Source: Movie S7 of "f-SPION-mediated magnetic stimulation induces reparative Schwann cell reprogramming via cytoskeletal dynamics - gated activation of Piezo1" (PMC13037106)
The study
The authors make fluorescent magnetic iron oxide particles carrying phalloidin, which binds F-actin (f-SPIONs). Cultured RSC96 cells, a rat Schwann cell line, take them up, and a gradient magnetic field (GMF) then pulls on the particles. The authors ask how the cells respond to this force.

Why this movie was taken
It compares calcium signals with and without drugs that interfere with actin. Cells carry the calcium dye Fluo-4 (green, brighter when calcium rises); live confocal imaging. Four labelled panels: f-SPIONs+GMF (top left), Cyto D (top right), f-SPIONs+GMF+Cyto D (bottom left), f-SPIONs+GMF+Anisomycin (bottom right). Cytochalasin D (5 µM, 45 min) blocks actin polymerisation; anisomycin (0.2 µM, 12 h) blocks protein synthesis. Frames 2.16 s apart, 650 s in total; the field is switched on after 50 s of baseline. The file may include held or annotated frames. Scale bars 50 µm. White arrows and the white box are added graphics; the caption says yellow arrows give the field direction.

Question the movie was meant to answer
How does Fluo-4 signal behave over time in each of the four conditions, and does it differ between them?

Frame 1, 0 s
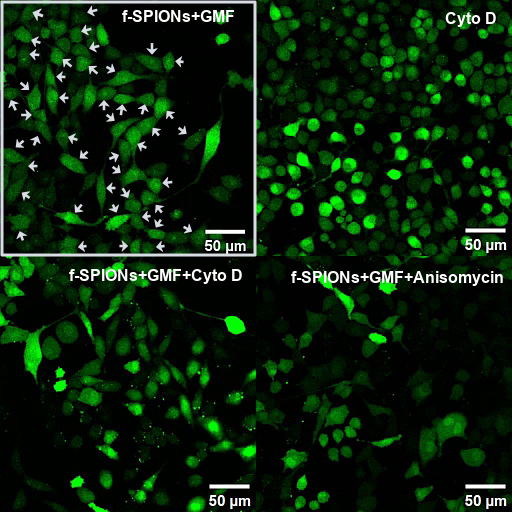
These are RSC96 Schwann cells at rest, holding cytosolic calcium low by pumping it out across the plasma membrane and into the ER. Fluo-4 brightens when channels in either membrane let calcium back in. Piezo1, a likely force sensor, opens mainly to membrane tension; in other cells actomyosin pulling can sensitise it, yet the actin cortex can also shield it (PMC9108448). Here, phalloidin-bearing particles should let the magnetic field pull on F-actin from inside. Cytochalasin D tests whether that route needs intact, polymerising actin, and anisomycin whether it needs proteins that ongoing synthesis maintains.

Only f-SPIONs+GMF, the boxed panel, is playing, so only it can show baseline: spindle-shaped cells with long, thin processes, typical of Schwann cells, carry moderate, fairly even Fluo-4 signal, and the arrows pick out cells the authors consider active. The drug panels are held stills and cannot be read as resting states. Cells with Cyto D alone are mostly rounded, as expected when actin no longer supports spreading; with f-SPIONs+GMF+Cyto D, rounded and elongated cells coexist; anisomycin-treated cells are mostly dim. Fluo-4 brightness also depends on dye loading and cell thickness, so each cell's change from its own baseline is the useful measure.

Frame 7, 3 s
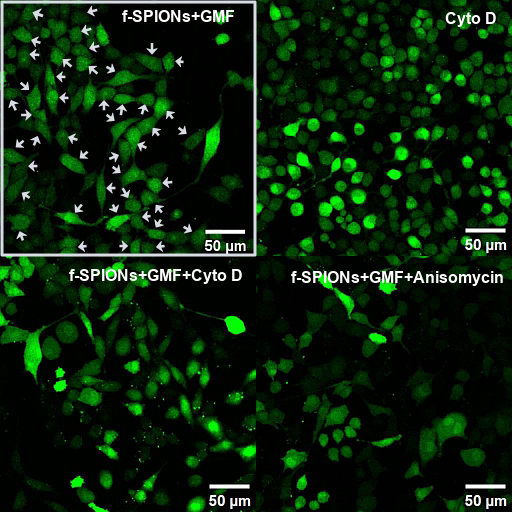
The f-SPIONs+GMF Schwann cells hold their calcium steady over this interval. The marked cells keep the same moderate Fluo-4 level, the typical cell changing by less than 1%, and the brighter spindle-shaped cell with the long processes stays bright without rising or fading. No cell flashes and no wave passes between neighbours. These are live frames; at 2.16 s per frame they span about 13 s of recording, so the labels run about four times too slow.

Calcium entry and removal are therefore roughly balanced in each cell. The stable bright cells look more like heavy dye loading, thick cell bodies or sustained raised calcium than brief spikes caught at their peak. Thirteen seconds is too short to rule out slow or rare spontaneous activity. The cells in the three drug panels are held stills, so their sameness says nothing, and with no field graphic yet present this cannot test a response to force.

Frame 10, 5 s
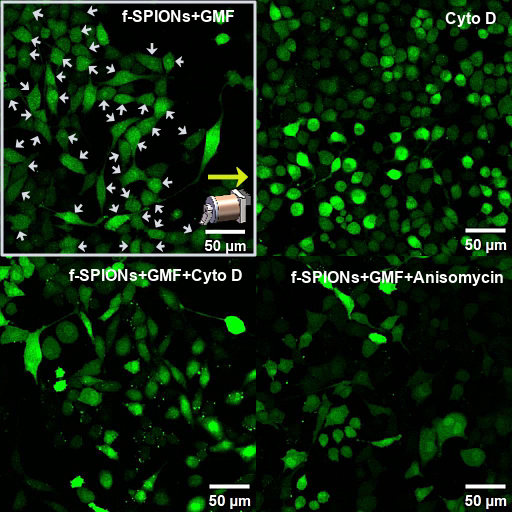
The f-SPIONs+GMF cells are still close to their resting calcium level as a magnet and field-direction arrow appear over them. The marked cells keep their earlier Fluo-4 level to within about 1%, and neither the cell bodies nor the long process of the bright spindle cell is visibly dragged along the arrow. The other three panels remain held stills.

At 2.16 s per frame this is about 19 s into the recording, earlier than the stated 50 s onset, so either the field came on early in this recording or the graphic precedes it. If the field has just come on, the particles would feel force almost at once, and mechanosensitive channels in other cells open within milliseconds. Enough calcium to brighten Fluo-4 may take longer to build up, especially if actin must first tighten or the ER must release its store. This stillness therefore does not count against a force response.

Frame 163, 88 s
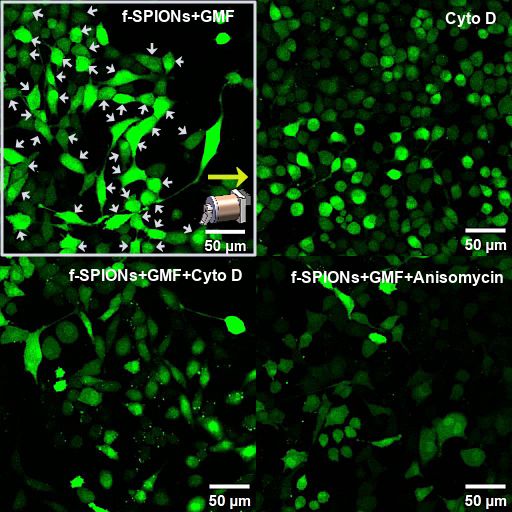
The f-SPIONs+GMF Schwann cells are now raising cytosolic calcium and holding it up. Fluo-4 climbs within seconds to about two minutes of the field graphic in most cells, central and spindle cells leading, and the typical cell reaches about 1.7 times its start by the 60 s label, roughly 4 min into the recording; it then stays high. More than four in five cells gain over 30%. Onset times do not follow distance along the field arrow, and no front crosses the group, so each cell seems to respond largely on its own, perhaps according to particle load.

A climb over minutes to a plateau suggests calcium entry outpacing removal, probably through force-gated channels, perhaps with ER release or store-operated entry; the dye cannot separate these. Cell bodies are not dragged along the field, so any pull is probably small or internal. One caution: about a quarter of the cells are already up by over 15% at 50 s of recording, the stated switch-on time. The rise follows the graphic, but if the field really came on at 50 s, it began before it.

The drug panels are held stills, so this is not yet evidence of inhibition.

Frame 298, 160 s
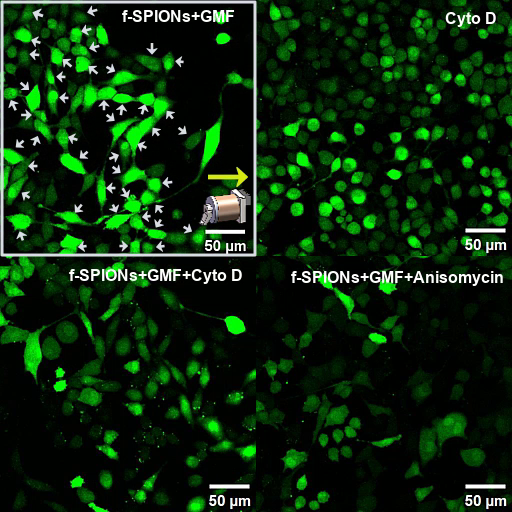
The f-SPIONs+GMF Schwann cells keep calcium raised across most of the group, but individual cells now diverge. About one in eight climbs further: a marked cell at the edge of the cluster opposite the magnet, two cells in the central row, and an elongated cell with the small marked cell touching it, which climb together from about the 100 s label and reach over twice their starting Fluo-4. About one in five falls by more than 15%, and a few of these early responders return to their starting level. Pumps have therefore caught up with entry in some cells while others still gain.

The late risers are scattered and no front crosses the group, which supports mostly cell-by-cell recruitment; the touching pair leaves room for local signalling, for example by released ATP. Differences in particle load, actin coupling or channel number could set each delay. Maintained entry, perhaps store-operated, probably sustains the plateau, although display saturation hides further change in the brightest cells.

The drug panels are still held, so the comparison remains open.

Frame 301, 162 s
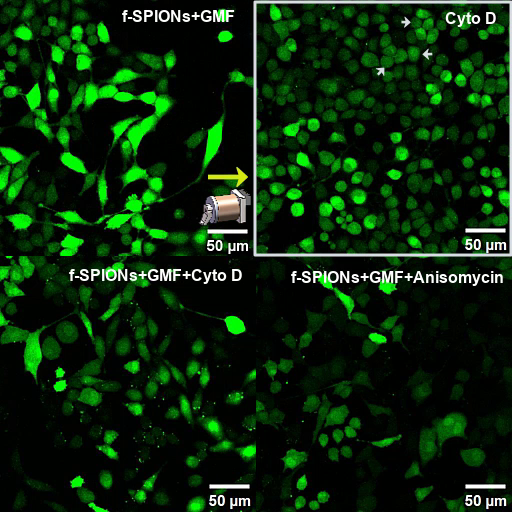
The f-SPIONs+GMF Schwann cells, now held on their last frame, still show raised Fluo-4 in most central, spindle and clustered cells. Calcium in most of them had therefore not returned to baseline after about 650 s of recording, which fits continued entry or slow clearance better than one brief store release.

The Cyto D-alone sequence now starts as the box moves to it, and its cells jump to a different state: several, including the three newly arrowed cells, are dimmer than in the held still, while the population as a whole is slightly brighter. This is a cut to the start of that recording, not calcium handling, so the panels play in turn and each has its own clock.

Cyto D cells, labelled without particles or field, test what the drug does to calcium by itself. They are mostly rounded, with varied Fluo-4, and this is their starting level. Any later activity would be spontaneous or caused by actin disruption, giving the background against which to judge the combined treatment.

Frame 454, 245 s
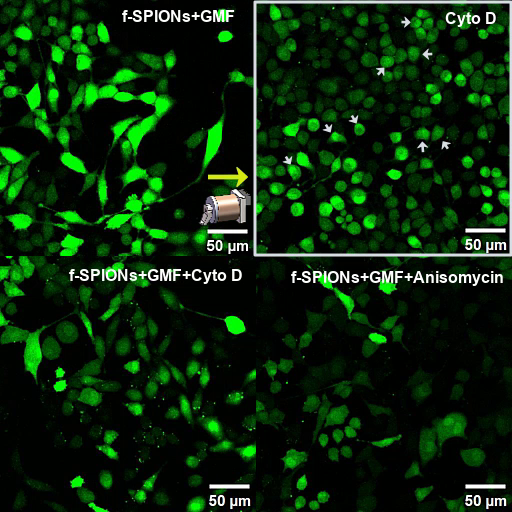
A minority of Cyto D-treated Schwann cells let cytosolic calcium creep up, while much of the population holds its level or slowly dims. The marked cells stay nearly flat at first, then rise mostly between the 212 and 245 s labels, about 3.5 to 5.5 min into this recording: a wedge-shaped cell gains about a quarter, the small round cell beside it about half, and a marked cell in the dense upper group more than half. In a nearby marked pair, one cell rises slightly and late and the other briefly. Fewer than one cell in ten gains over 15%, about a third lose that much, and no wave spreads.

These slow, scattered rises are weaker and far rarer than the group-wide response in f-SPIONs+GMF. With no particles or field named for this condition, they probably reflect spontaneous store release, leak after actin disruption, or a light-induced rise; the general dimming fits bleaching or dye loss. Cyto D alone therefore does not reproduce the large response, although these cells are rounder and more crowded, so the comparison is imperfect.

The two particle-plus-drug panels are still held, so whether Cyto D blocks the force response is untested.

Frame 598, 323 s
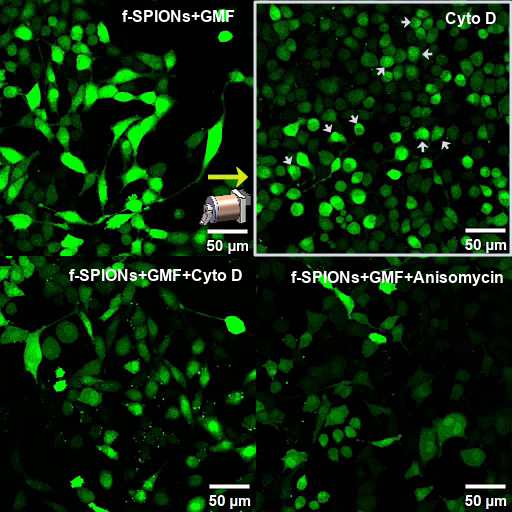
Cytosolic calcium in the Cyto D-treated Schwann cells stays near a steady level across most of the population, with further slow gains in a few cells. One cell of the marked pair keeps climbing and stays brighter than its partner, which also edges up. The marked cell in the dense upper group gains a little more, then levels off by about the 262 s label; the wedge-shaped cell edges up. An unmarked elongated cell with a thin process also brightens, its process becoming easier to see, though a slight focus shift could contribute. About seven in ten cells stay within 15% of their level, roughly as many fall as rise, and no wave forms.

Small rises that persist rather than spike suggest a slight shift in the balance between calcium leak and pumping in individual cells, perhaps as actin loss alters channels or store contacts; slow stress from the drug or illumination is also possible. Over the whole recording the typical cell loses about a tenth of its signal, so Cyto D alone gives a weak, patchy background on a slow fade. The two particle-plus-drug panels are still held, so the blocking test remains open.

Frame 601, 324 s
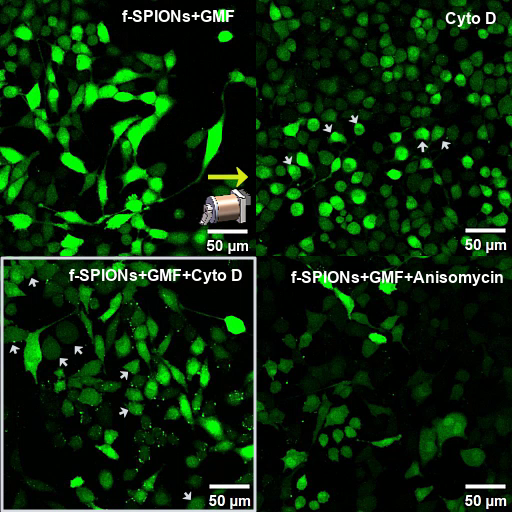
The Schwann cells in f-SPIONs+GMF+Cyto D now appear in what is probably their resting state, as the box moves to them and their sequence starts. The marked large round pair carry only faint Fluo-4, and two small jagged cells nearby, bright a moment ago, are much dimmer. Many central and far-side cells are instead much brighter than in the held view, some nearly twofold. Several cells also shift shape or position at once, too abruptly for calcium pumping or cell crawling, so this is a cut to another time point, not calcium handling.

If the held view comes from late in this recording, a few marked cells gain calcium despite Cyto D while many others lose signal, and any block would be incomplete. Long processes persist, probably on microtubules. The response itself remains to be seen.

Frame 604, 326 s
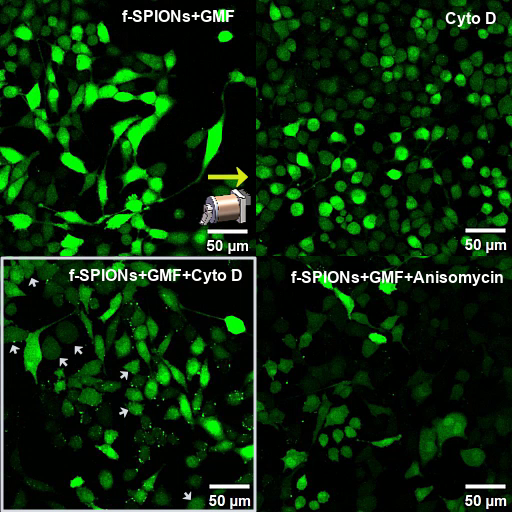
No cell visibly changes its calcium over this step. In f-SPIONs+GMF+Cyto D, the marked round pair stay faint, the other marked cells keep their dim to moderate Fluo-4, and the bright cells with long processes neither rise nor fade. This steadiness fits a resting state in which leak and pumping balance, and it gives each marked cell a starting level for judging a later response. It is too brief to exclude slow drift, and no field graphic has yet appeared over these cells.

The Cyto D-alone cells lose only their arrows; their modest gains remain on what is probably a held last frame, so that sequence ended without those cells returning to their starting level. The anisomycin-treated cells are also unchanged and probably held. Whether disrupting actin weakens the force response is still to be seen.

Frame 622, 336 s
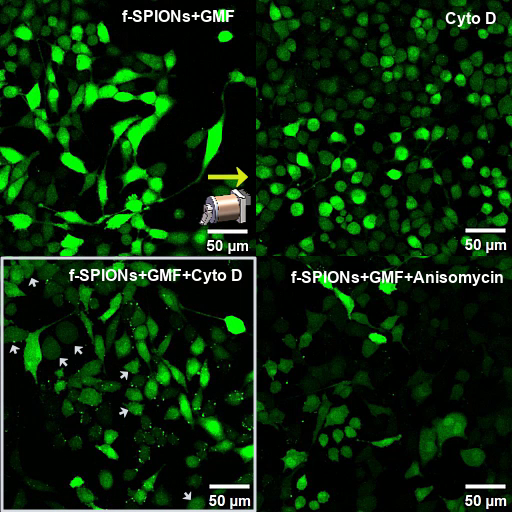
The Schwann cells in f-SPIONs+GMF+Cyto D continue to hold near their resting calcium, with no cell rising from its starting level. The marked round pair stay faint, the two marked cells in the central group keep moderate Fluo-4, and the bright spindle cell beside the pair stays bright without spiking. Fluo-4 slips by about 4% in the typical cell, too evenly shared to be individual calcium events; bleaching or dye loss is likely. No signal passes between touching neighbours.

These are live frames covering roughly 40 s, so carrying particles while actin polymerisation is blocked does not by itself set off rapid calcium activity here; leak and pumping remain matched. That makes a usable baseline, although the slow creep seen in some cells with Cyto D alone took far longer to show and could still appear. No field graphic is present over these cells, so this steadiness is not evidence that Cyto D blocks the force response. The other panels are held.

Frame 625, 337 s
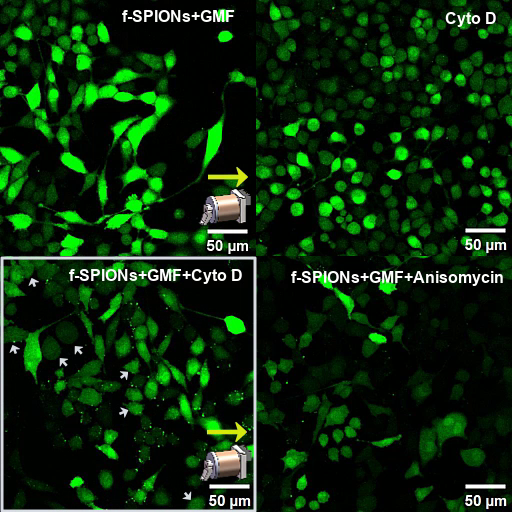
The f-SPIONs+GMF+Cyto D cells are still at their resting calcium level as the magnet and field arrow appear, so this is the starting point for the force test rather than a response. The marked round pair stay faint, the two marked central cells keep moderate Fluo-4, and no cell body or long process shifts along the field. The f-SPIONs+GMF cells were just as still when their graphic appeared, so this cannot be read as block.

Cytochalasin D caps growing filament ends, and in other cells it leaves short filaments and actin clumps. Phalloidin on the particles could still bind and stabilise these, so the magnet may have something to pull on, but probably without a continuous network to carry tension to membrane channels. If that network matters, calcium rises should be fewer, smaller or later than without the drug. The other conditions are unchanged and probably held.

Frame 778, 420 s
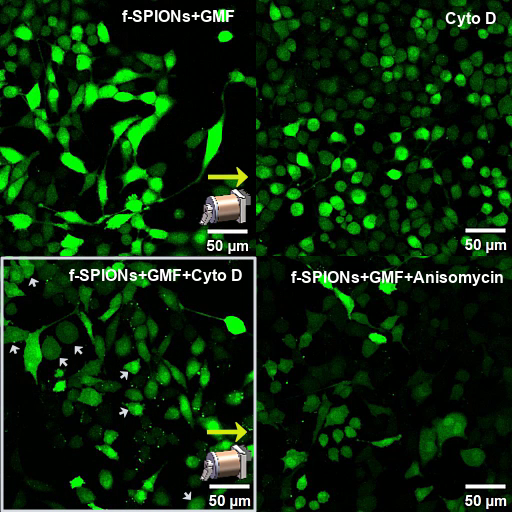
With actin polymerisation blocked, the magnet-exposed Schwann cells split: about a quarter raise cytosolic calcium slowly, while more than a third lose Fluo-4. One marked central cell gains gradually, most clearly from about the 378 s label, and the other modestly. The marked round pair rise by half or more from a faint start, though they stay dim, and marked cells on the flank away from the magnet also gain. Two small unmarked cells near the pair show the largest absolute gain; they were angular from the start and do not shrink. Many cells in the centre and toward the magnet fade by a third or more, and no wave forms.

Risers here are half-way up about 4 min after the field graphic, against about 2 min in f-SPIONs+GMF, and they are far fewer, so this supports actin carrying much of the force to calcium channels. The remaining rises could reflect short filaments still pulled by particles, or the same patchy creep seen with Cyto D alone. The fading fits bleaching or dye loss better than pumping, though its concentration on one side also suggests a tilted focal plane, which could exaggerate gains on the other. The two angular cells end in the form of the held view, confirming that it came from late in this recording.

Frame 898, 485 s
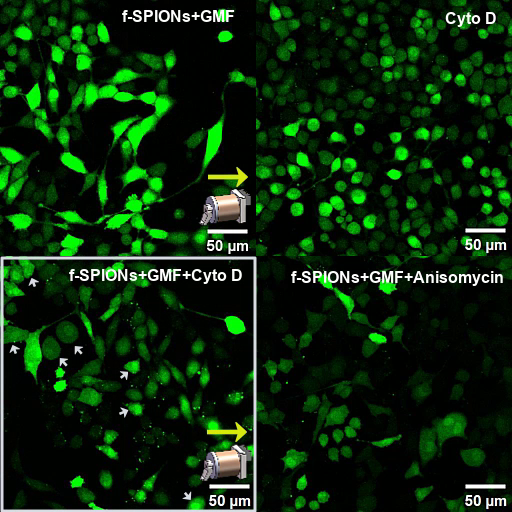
With actin polymerisation blocked, the f-SPIONs+GMF+Cyto D Schwann cells add only isolated, slow calcium rises without turning into a group response. The clearest new riser is the marked cell beside the magnet, dim at 420 s and bright by 485 s, most of its gain coming after about 452 s. One of the marked round pair climbs further, its nucleus standing out, while the other holds; the two marked central cells keep or slightly lose their gain. The two angular cells near the pair brighten to the display ceiling by about 452 s, and their bright area grows rather than shrinks, so dye concentration by contraction is not supported; lasting calcium entry or injury remain possible. Fewer than one cell in ten gains over 15%, over a third dim by that much, and no wave forms.

Delayed, scattered recruitment against a fading population suggests that intact actin sets how many cells respond and how soon, more than whether any can. Residual filaments pulled by particles could explain the late rises, but so could the creep seen with Cyto D alone. One responder near the magnet is too few to show dependence on field strength. The anisomycin panel is still held.

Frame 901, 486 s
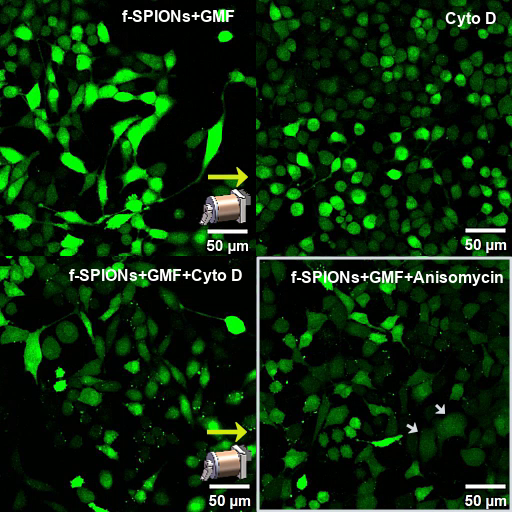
The Schwann cells in f-SPIONs+GMF+Anisomycin now appear in what is probably their resting state, with no field graphic over them. Most carry low to moderate, even Fluo-4, and many are spread, angular or spindle-shaped. Anisomycin stops ribosomes forming peptide bonds, so it could deplete short-lived proteins, perhaps including some that link actin to channels, without directly severing filaments. In PC12 cells it activates p38 and JNK stress kinases even at 10 ng/mL, a dose that spares translation, while 1 µg/mL blocks it (PMC12729296); the 0.2 µM used here, about 50 ng/mL, lies between, so how far synthesis is blocked in these cells is uncertain.

The abrupt change is a cut to another time point, not calcium handling. The marked large pair and an upper spindle cell are dimmer than in the held view, while many neighbours are brighter, some having been almost invisible before. The held view therefore probably shows a late state: a few cells may gain calcium while many lose signal, through bleaching, dye loss, focus drift or falling calcium.

The f-SPIONs+GMF+Cyto D cells lose only their arrows and keep their scattered gains on a held last frame.

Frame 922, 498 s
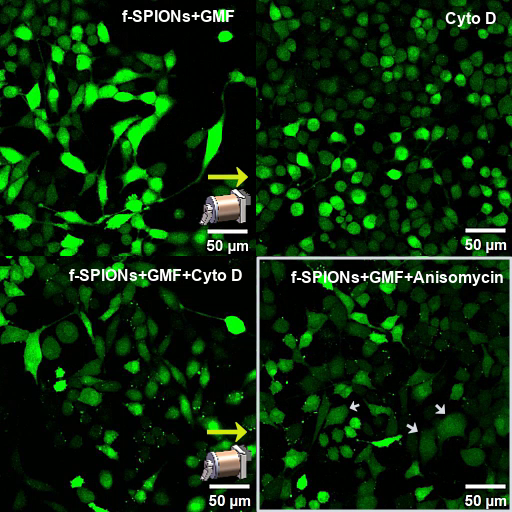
The Schwann cells in f-SPIONs+GMF+Anisomycin brighten slightly before any field graphic appears. Almost every cell gains a little Fluo-4 together, about 8% in the typical cell and nearly a fifth in the marked large pair; a newly marked angular cell, next to a cluster of small rounded cells, gains about a tenth. The bright, thin cell between them stays bright, and no wave forms. A small shift shared across the field looks more like a focus or illumination change than separate calcium releases, though a mild general rise cannot be excluded. The baseline is therefore not flat, and early rises after the field must be judged against it.

Many of these cells keep spread bodies and pointed corners, a shape that usually needs tensioned actin and adhesions. Anisomycin has therefore probably left much of the force-bearing network in place, unlike Cyto D, so a weak response here would point more to missing channels or linker proteins than to lost actin, though general drug stress could also contribute. The other panels are held.

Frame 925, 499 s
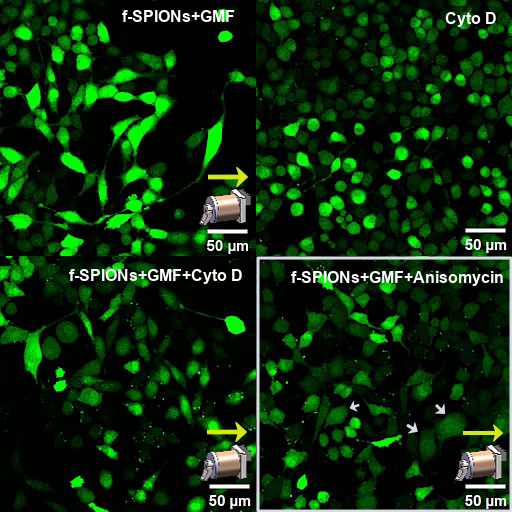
The f-SPIONs+GMF+Anisomycin Schwann cells have not responded abruptly as the magnet and field arrow appear, so this is the start of their force test. The marked large pair stay dim, the marked angular cell keeps moderate Fluo-4, and no cell body or corner is drawn along the field. They are not quite at rest, however: the slight shared brightening was already under way. Cells in both other magnet conditions also showed no sudden change at this point, so this is not evidence of block.

Calcium rises that build over a few minutes are too quick to depend much on proteins made during the pull. The 12 h treatment more probably tests whether the cells' existing stock of channels, linkers or actin regulators has run down. If that stock suffices, many cells should rise as they did without drug; a sparse response could mean depletion, but also lower particle uptake or stress signalling. The other panels are held.

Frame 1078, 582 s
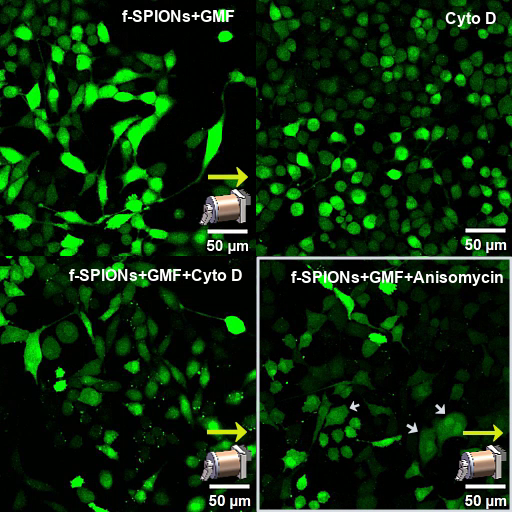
In the anisomycin-treated, magnet-exposed Schwann cells, a small shared rise already under way before the field graphic peaks soon after it, then most cells lose signal and only a few end higher. By about the 508 s label the typical cell has gained roughly a fifth, then it falls back and keeps fading, to about two-thirds of its level at the graphic by 582 s. The marked large pair follow this early bump and return to their start, then rise again from about 554 s, ending about half brighter with prominent nuclei; the marked angular cell gains only slightly. An upper spindle cell climbs steadily from the beginning. The bright thin cell, its small rounded neighbours and many cells farther up fade after the bump.

A bump that starts before the field and spreads across nearly all cells is probably focus or illumination, not a force response. The later fading fits bleaching, dye loss or focus drift, and drift could also sharpen the flat pair's nuclei. Even so, f-SPIONs+GMF cells rose far more widely and stayed up. Spread bodies persist, so the weak response probably reflects depleted channels or linkers more than wholesale actin loss, though lower particle uptake or drug stress remain possible.

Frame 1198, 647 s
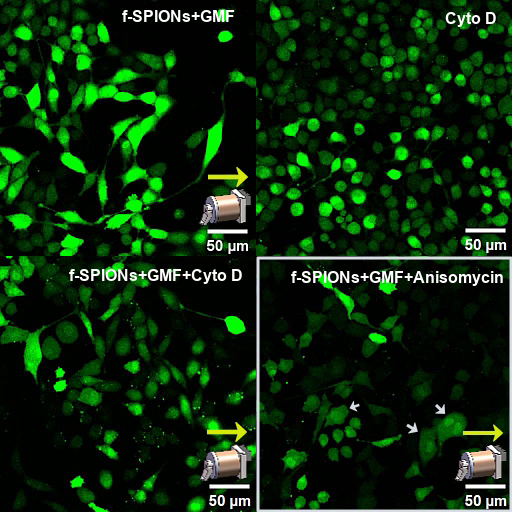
The anisomycin-treated Schwann cells never build a group calcium response: the few risers roughly keep their gains, no new ones join, and most of the population goes on losing Fluo-4, the typical cell by another quarter. The marked large pair hold their raised signal with bright nuclei, and the upper spindle cell stays bright, while the bright thin cell, the small rounded cells and many farther up dim. Lasting signal in the pair, against falling neighbours, suggests sustained entry, though focus drift could favour flat cells.

Fading is not special to this drug. Cyto D-alone cells lost about an eighth of their signal, and in the paper's companion control movie untreated cells lost about a tenth and cells with particles or field alone about a quarter. Bleaching or dye loss therefore probably explains part of it; the halving here is larger, so drift, falling calcium or poor dye retention may add to it.

Across the four conditions, only f-SPIONs+GMF gives a widespread, sustained rise. In that control movie neither particles nor field alone raised calcium, which makes illumination or particle load alone unlikely causes. This supports a force route needing intact actin and probably a maintained protein stock, but without uptake measurements here it remains an inference.

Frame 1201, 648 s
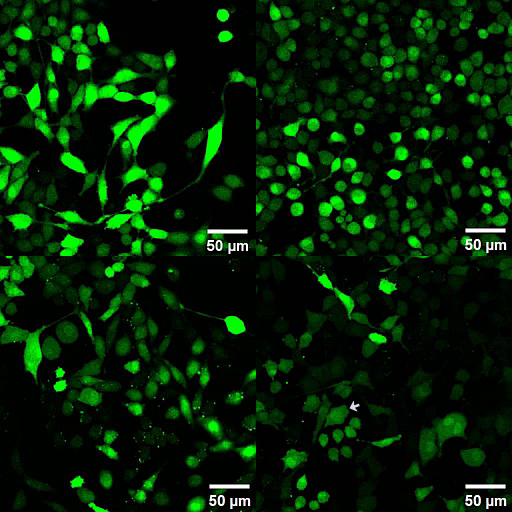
No Schwann cell visibly changes its calcium over this step. The field graphics disappear, but all four panels are held on last frames, so this does not show cells responding to magnet removal. The sequences end with Fluo-4 still high across much of f-SPIONs+GMF, raised in only scattered cells in both Cyto D conditions, and raised in a few flat or spindle-shaped anisomycin-treated cells among dim neighbours.

Cells that lay under the magnet drawing are now exposed. A pair in f-SPIONs+GMF has only faint Fluo-4, about the level it had before the drawing covered it, so these two cells had gained nothing by the end despite lying on the side the arrow points toward; particle load, channel number or dye loading could differ. A rounded anisomycin-treated cell beside the formerly marked large pair is slightly brighter than at its start while most neighbours faded. Because no recovery after field-off is shown, the movie cannot tell whether continued pull sustains the calcium plateau or whether, once triggered, store-operated entry or slow clearance maintains it.

